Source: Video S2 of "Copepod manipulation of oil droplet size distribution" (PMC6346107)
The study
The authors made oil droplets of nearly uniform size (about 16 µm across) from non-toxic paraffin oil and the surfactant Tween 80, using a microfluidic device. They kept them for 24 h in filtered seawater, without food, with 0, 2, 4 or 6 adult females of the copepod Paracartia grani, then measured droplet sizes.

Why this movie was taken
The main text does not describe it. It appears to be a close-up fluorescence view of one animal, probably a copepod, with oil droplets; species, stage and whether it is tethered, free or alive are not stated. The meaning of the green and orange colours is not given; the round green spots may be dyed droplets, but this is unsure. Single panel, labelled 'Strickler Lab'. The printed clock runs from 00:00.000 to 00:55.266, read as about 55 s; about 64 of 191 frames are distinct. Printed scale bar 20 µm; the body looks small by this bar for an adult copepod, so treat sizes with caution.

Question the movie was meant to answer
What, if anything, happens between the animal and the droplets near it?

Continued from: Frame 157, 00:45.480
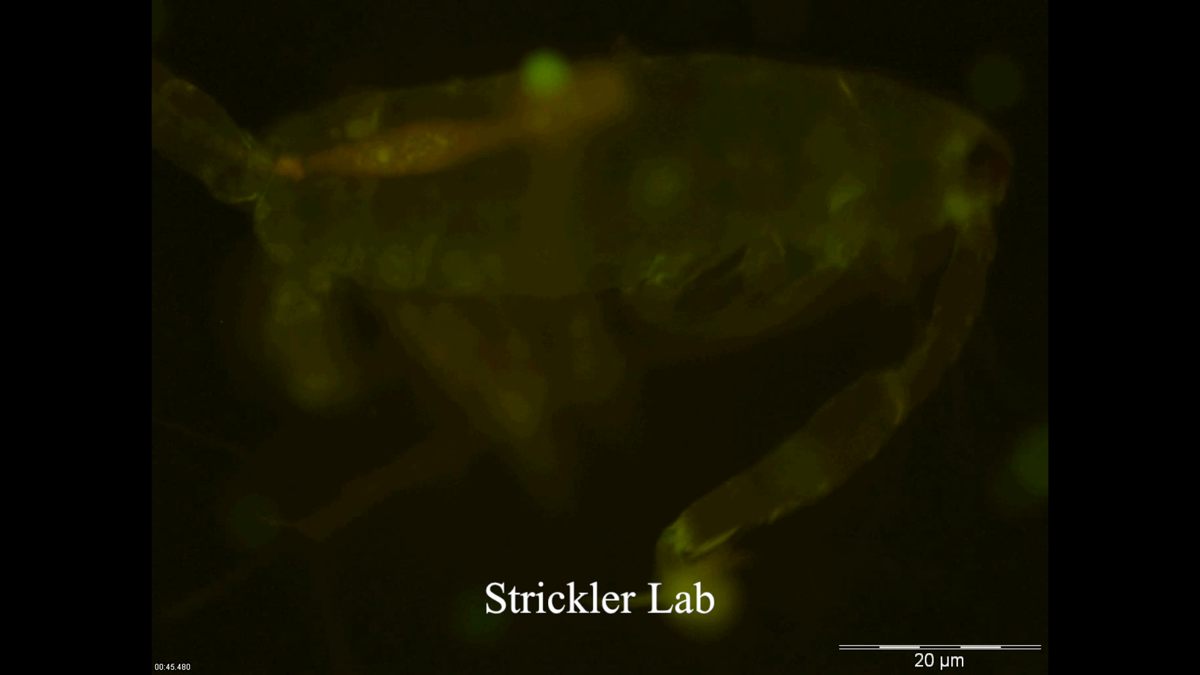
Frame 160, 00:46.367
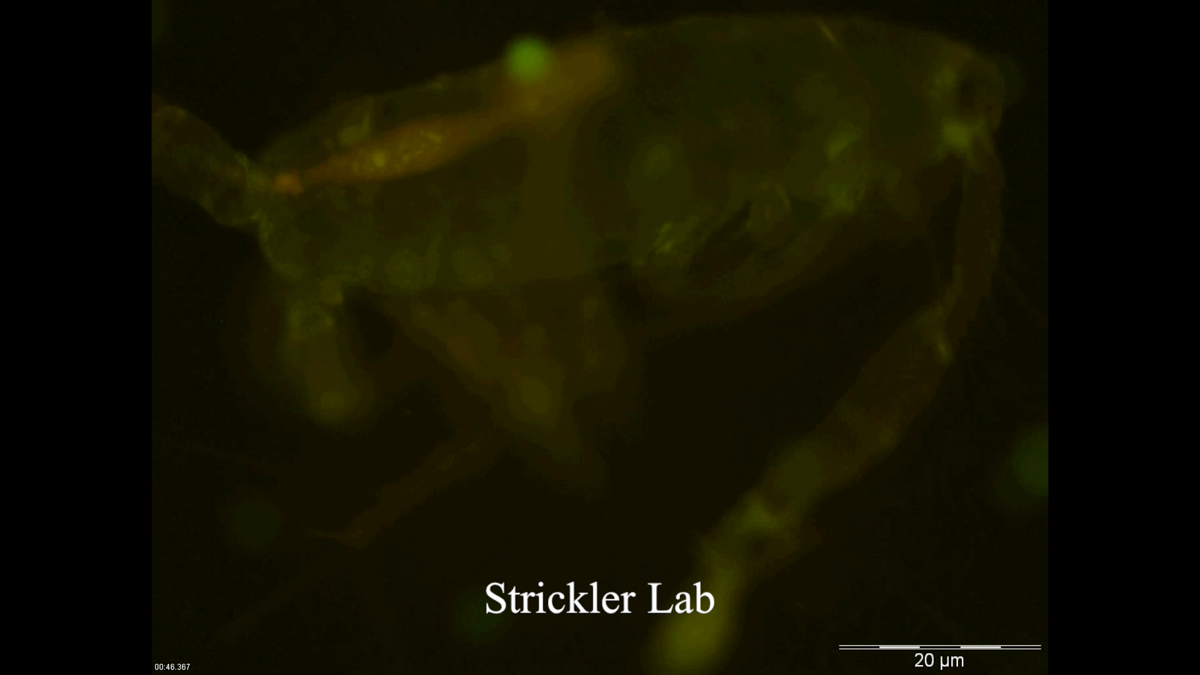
The animal swings its head back up while the urosome joint sinks, and it straightens the antennule. The outer joint, sharply folded before, now lies almost in line, and the limb's base swings further than the body's tilt alone would carry it. Both suggest that the antennule's muscles extended it, although movement in depth could change the apparent bend. The legs and mouthparts follow the body's rotation closely, so no kick or feeding beat is evident. The glowing body by the antennule's end now appears as a continuation of the shaft, so it was probably the blurred outer limb, not an oil droplet.

The gut is carried along without a clear new squeeze.

The dorsal droplet moves as a point fixed to the tilting body would, strengthening adhesion. In contrast, a faint droplet overlapping the antennule stays almost in place as the limb sweeps across it, so it probably lies at another depth. Nothing is captured or broken up.

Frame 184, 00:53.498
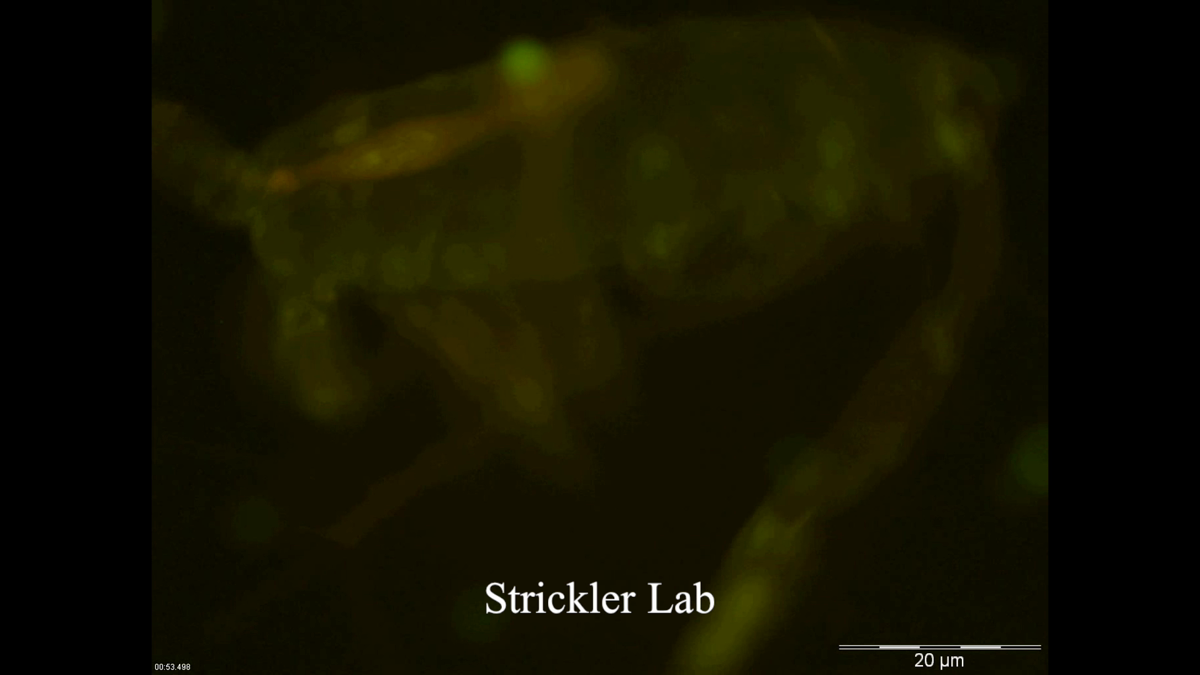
The animal finishes its posture adjustment early, then rests while its gut makes one more headward squeeze. Within the first second the head dips back slightly, and the outer antennule swings a little further from the mouthparts and blurs, probably the last of its extension plus a change in depth. The limb and body then hold almost still for about five seconds.

During that rest the gut works on its own. At about 51 s the tube ahead of the urosome joint narrows, the spindle draws in and plumps, and the bright inclusion is carried headward. By 52.6 s it has slipped back, and it ends as far from the joint as it began. Because the body is still, this stroke is internal, and it shows that the squeezing goes on at long intervals. The knob at the joint stays narrow, so the contents are still retained.

By 53.5 s the body has slid slightly tailward, the front of the body and urosome have softened, and the outer antennule has sharpened, so the animal has probably rolled or shifted in depth, though refocusing could add to this. No leg kick or feeding beat is evident. The dorsal droplet makes much the same small slide as the body while droplets in the water stay put, further supporting adhesion. The antennule's swing uncovers the faint droplet without dragging it, as expected if they lie at different depths. No droplet is captured or broken up.

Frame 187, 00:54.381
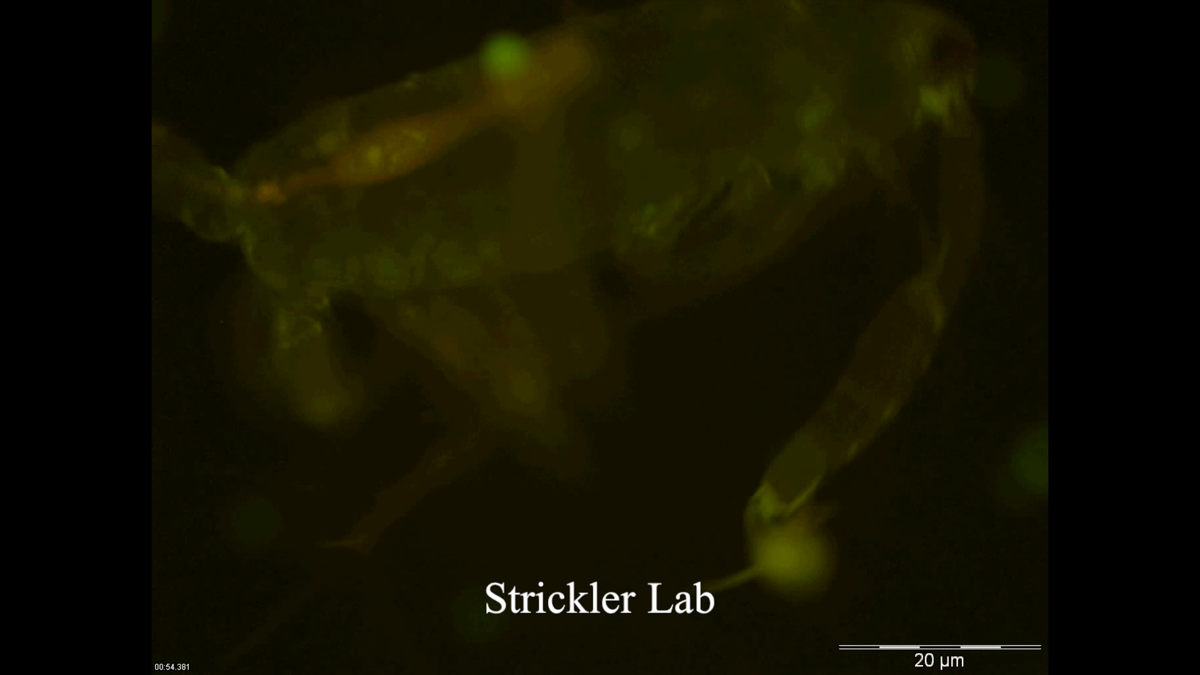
The animal flexes its outer antennule again, and its gut appears to resume squeezing. In under a second the head rises, the urosome joint drops and the body shifts slightly tailward. The outer antennule, which had lain almost in line, folds sharply at a joint and now ends in a round glow with a thin bristle projecting from it. The limb's inner part mostly follows the body, so muscles probably bent the outer part toward or away from the viewer. The glow's return with the fold supports reading it as blurred limb, not captured oil.

In the gut, the bright inclusion moves headward relative to the urosome joint, the spindle plumps and the tube behind it narrows. This repeats the earlier headward squeezes, although a change in depth may exaggerate it; nothing visibly passes into the urosome.

The dorsal droplet travels roughly with the body while the others stay put, again favouring adhesion. No swallowing or break-up is visible.

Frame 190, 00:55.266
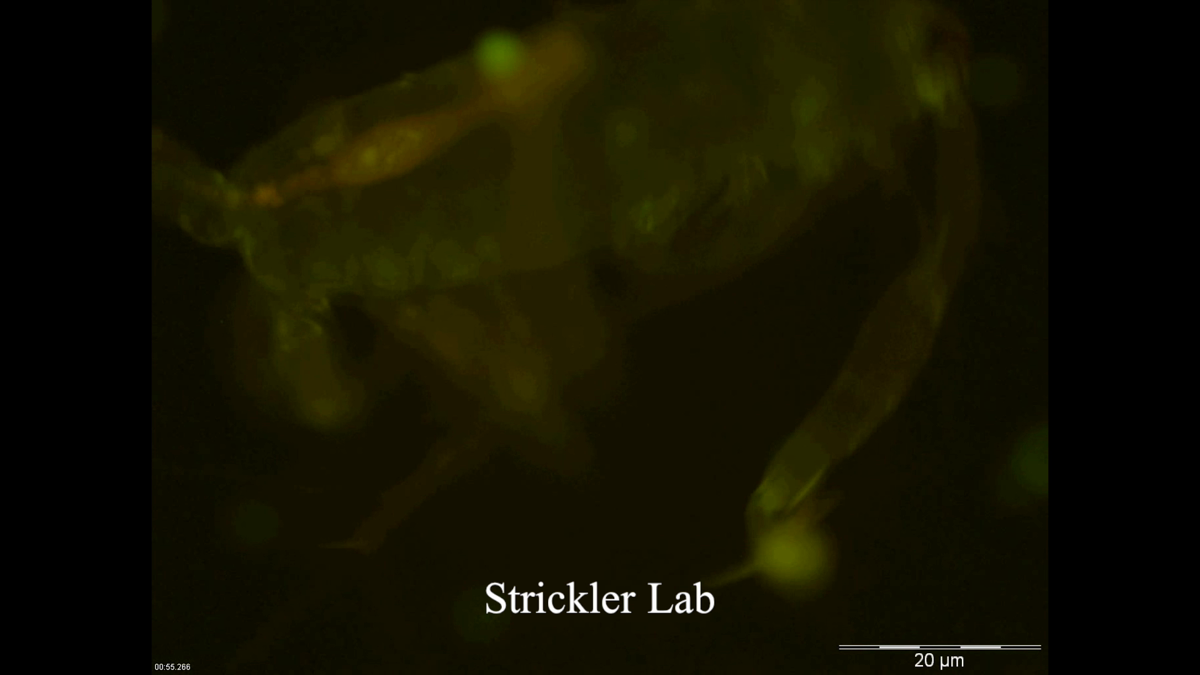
The animal adds only a small continuation of its last posture change, sliding slightly tailward as the head rises and the urosome joint sinks. The outer antennule keeps its sharp fold and stays almost in place, so its muscles probably hold the bend while the base adjusts to the tilt. The eye region and mouthparts soften, suggesting a slight roll or change in depth. No leg kick or feeding beat is evident.

The gut holds its last squeeze: the inclusion keeps its distance from the urosome joint, the spindle stays plump and the knob behind it stays narrow. The movie thus ends with contents retained, so mixing remains better supported than defecation.

The dorsal droplet shifts with the body again, while droplets in the water stay put. The best-supported interaction is one droplet stuck to the body surface, though a side view cannot prove contact. No capture, swallowing or break-up was visible, and nothing shows that the gut contains oil.

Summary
The animal, probably a copepod, is alive. A muscular gut runs along its back to the urosome joint, and circular muscle probably squeezes it. The main stroke is headward: the tube near the joint narrows or a neck forms behind the contents, the spindle ahead plumps, and a bright inclusion moves toward the head, then slips back. This happened at 5–6 s, 10 s, 12–14 s, 28–30 s, 33 s, weakly at 39–40 s, again near 51 s, and at 54 s. At 12–13 s several constrictions divided the tube at once. The narrow joint never visibly opened, which fits mixing and retention better than defecation, although focus changes affect apparent width.

From about 42 s, the animal also adjusted its posture. Its head dipped, then rose by 46 s, while the antennule appeared folded at an outer hinge by 43 s, straight by 46 s, and folded again near 54 s. The limb's swollen middle and hinge resemble a male's antennule. No escape kick or feeding beat was evident, though a picture about every 0.9 s could miss brief strokes. Throughout, one droplet-like body remained at the dorsal edge, while others stayed put in the water.

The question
The best-supported interaction is one droplet stuck to the animal's dorsal surface. The movie answers the question partly. From 42.850 to 46.367 to 55.266, the body tilts and slides, and the droplet travels with it, closely in most steps and more roughly in the largest, when the animal probably also rolled; droplets in the water do not move. Because it ignores gut squeezing, a place inside the gut lumen is unlikely. One side view cannot exclude a droplet or lipid body just beneath the cuticle. It was already there at the start, so its attachment was not seen. No capture, swallowing or break-up appears, and whether gut contents include oil remains unknown. Acartia, Temora and Parvocalanus do swallow crude-oil droplets (PMC4078238), and in this paper's Video S3 another copepod's gut holds a very bright round body that shuttles back and forth, possibly swallowed oil. Here the inclusion's colour balance lies between the gut's and the droplets', which settles nothing. The printed bar would make the prosome only about 74 µm long, implausibly small for an adult, so it is probably wrong.

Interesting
First, the gut repeatedly drives its contents headward, at irregular intervals of a few to about 15 seconds. Forward and backward gut movements are known in another copepod (PMC6603195). They may mix food with enzymes or delay emptying. I am fairly sure of the reversal, but not of its purpose. Tracking inclusions at fixed focus, in fed and starved animals with and without droplets, would test it.

Second, contents gather in a spindle that holds bright inclusions and keeps returning. This could be a faecal pellet forming, with food remains or oil inside; I have low confidence. In Oithona, midgut constrictions have been proposed to shape and move pellets (PMC5957050). Spectral imaging against undyed-oil and no-oil controls, followed by examination of released pellets, would identify the contents.

Third, the attached droplet keeps its place, and its blurred outline keeps the same diameter, about a twentieth of the prosome's length, through repeated tilts. A sticky patch, a bristle or the surfactant-coated oil itself might hold it. Adhesion is likely, its mechanism unknown. Depth imaging could confirm the position; comparing live animals with clean moults, and with different surfactants under controlled flow, would test what holds it and whether grooming removes it.

